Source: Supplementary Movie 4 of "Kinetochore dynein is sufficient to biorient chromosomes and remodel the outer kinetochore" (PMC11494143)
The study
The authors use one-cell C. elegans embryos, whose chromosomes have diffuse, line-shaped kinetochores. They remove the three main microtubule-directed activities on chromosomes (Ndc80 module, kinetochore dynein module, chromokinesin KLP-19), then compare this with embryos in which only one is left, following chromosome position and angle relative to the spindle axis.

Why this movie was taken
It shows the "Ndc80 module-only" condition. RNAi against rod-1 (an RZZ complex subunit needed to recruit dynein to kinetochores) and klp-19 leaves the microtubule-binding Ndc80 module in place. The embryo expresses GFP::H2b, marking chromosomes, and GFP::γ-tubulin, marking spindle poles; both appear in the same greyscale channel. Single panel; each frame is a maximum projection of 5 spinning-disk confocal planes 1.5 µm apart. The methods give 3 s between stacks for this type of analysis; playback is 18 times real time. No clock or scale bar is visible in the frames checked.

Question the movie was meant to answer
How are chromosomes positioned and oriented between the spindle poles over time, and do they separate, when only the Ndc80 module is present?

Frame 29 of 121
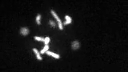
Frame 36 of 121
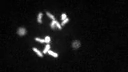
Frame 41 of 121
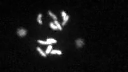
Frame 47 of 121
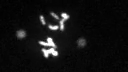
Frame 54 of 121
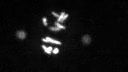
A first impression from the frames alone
Chromosomes facing the inter-pronuclear gap lie along it, and the inner one turns crosswise when the gap closes. Frames: a chromosome-free strip lies near the pole-to-pole line for most of the movie. On the lower side the two junction chromosomes flatten along this strip. On the upper side, the bowed chromosome that approaches it around frames 45-52 also turns nearly lengthwise, with its convex side toward the strip. As the gap closes (frames 83-98), the inner junction rod turns to about 60 degrees and meets the upper block. Established: envelope membranes persist between the parental chromosomes in this embryo. Inference: a remaining membrane partition could hold nearby chromosomes lengthwise mechanically. Part of the failure to biorient would then be a barrier effect rather than a weakness of Ndc80 attachments, and could also contribute in embryos lacking all three activities.

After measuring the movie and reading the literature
Chromosomes beside the gap are not specially lengthwise
In one embryo some chromosomes beside the gap between egg and sperm sets lie along the spindle, but on only one of its two sides, and only for part of the time, are they more lengthwise than chromosomes further away, so the proposed membrane effect is not shown.

Two limits first. No movie here marks membrane, so a membrane cause cannot be tested. And one check came out partly against my reading: in early Blank Slate frames, where the gap is tilted 30-36 degrees from the spindle, gap-side chromosomes lay closer to the gap (25-28 degrees) than to the spindle (37-39). Distant chromosomes shared this lean, so inherited layout or fitting bias may explain it.

The visible events are largely real. In this Ndc80-only embryo a strip between the egg and sperm sets narrows from about 8-10 pixels near frame 29 and closes by about frame 83. Two lower rods lie within about 35 degrees of the axis, and the inner one turns from 26 to 74 degrees between frames 84 and 94. An upper bowed chromosome is lengthwise in frames 47-53.

The link to the gap is weak. Chromosomes beside the gap are consistently more lengthwise than distant ones on one of two sides, in frames 45-70 (29 versus 47 degrees). On the other side they are not (29 versus 28; in the narrowest band, more crosswise). The bowed chromosome turns away to 55 degrees by frame 66, before closure. The left lower rod stays lengthwise after closure. A lower rod was already lengthwise in frames 3-19.

None of eight sides in four other movies shows the predicted sign in every band. Blank Slate is the cleanest comparison, because nothing on those chromosomes should turn them: 32 versus 30 and 32 versus 32 degrees. In the dynein-only embryo gap-side chromosomes are more crosswise (66 versus 44; 61 versus 48), but dynein acts there, so it is not a clean test. The measure reads 81-86 degrees on a metaphase plate.

The simplest account is poor orientation when dynein and KLP-19 are missing, starting from inherited positions, with passive alignment to microtubules. The authors report extensive mis-orientation in this condition and give the microtubule explanation for Blank Slate. Extending it to this embryo is my inference.

Work on wild-type embryos shows membrane between the sets until shortly before anaphase. When the lamina cannot disassemble, the membrane stays, yet 7 of 12 embryos align chromosomes. This argues against a necessary block but not against a small delay.

In the paper's figures and pages I viewed, chromosome angle is not plotted against distance from the gap. What is left is known mis-orientation, with a small untested possibility that membrane contributes. It needs a membrane marker and more embryos.

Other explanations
(a) Membrane partition holds chromosomes lengthwise. For: membrane persists until about 10-40 s before anaphase in wild type; upper side frames 45-70; tilted-gap result in Blank Slate; inner rod turns just after closure. Against: 1 of 2 sides; 0 of 2 in Blank Slate; bowed chromosome turns before closure; left rod stays after it. Main cause 0.07, small local contribution 0.2.
(b) Inherited prophase layout along the flattened envelope. For: lower rod at about 0 deg in frames 3-19; early Blank Slate chromosomes follow the tilted gap, outer ones too. Against: other rods turn freely; paper reports random angles at NEBD. Contributor 0.4, not exclusive.
(c) The late turn is Ndc80-dependent attachment or crowding that happens to coincide with closure: 0.75, from one rod, untested.
(d) Projection: end-on blobs and lost depth distort narrow-band angles (lower side, 3 px) but not the long resolved rods: 0.1 as the full explanation.
Dynein-only is not a clean test of (a), because dynein actively turns chromosomes; it shows only that being beside the gap did not keep them lengthwise.

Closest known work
Nearest: PMC11494143 (source, opened): same condition, reports mis-orientation and gives a microtubule explanation for parallel Blank Slate chromosomes. Left as new: only a comparison of angle with gap distance, which is mostly negative.
PMC7544505 (passages opened): with lmn-1 8A the envelope stays a barrier, yet 7 of 12 embryos align chromosomes. Differs: kinetochore and chromokinesin activities intact; 5 of 12 did not align.
PMC8956289 (passages opened): remnant membranes persist, scission 10-40 s before anaphase; authors infer chromosomes near the membrane are needed; none seen after hcp-3 depletion. Differs: follows membrane, not chromosome angle.
PMC9066052, PMC6303103, PMC10329006: search abstracts only.

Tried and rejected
Angle against gap distance in 3, 5 and 7 px bands and two gap widths: sign not consistent between sides. First gap fit was limited to 30 deg tilt and hit that limit in early Blank Slate; refitted to 60 deg, which gave the tilted-gap result partly against me. Chromokinesin-only frames 13-28 also have a tilted gap (33 deg): gap-side chromosomes are at 48 deg to it versus 61 to the axis, closer to the gap line but aligned with neither. 5x gain view showed nuclear haze and blur, no line in the gap, but the strain has no membrane marker, so this is uninformative. Bootstrap intervals describe time variation in one embryo, not variation between embryos. Gap width depends on the threshold used.

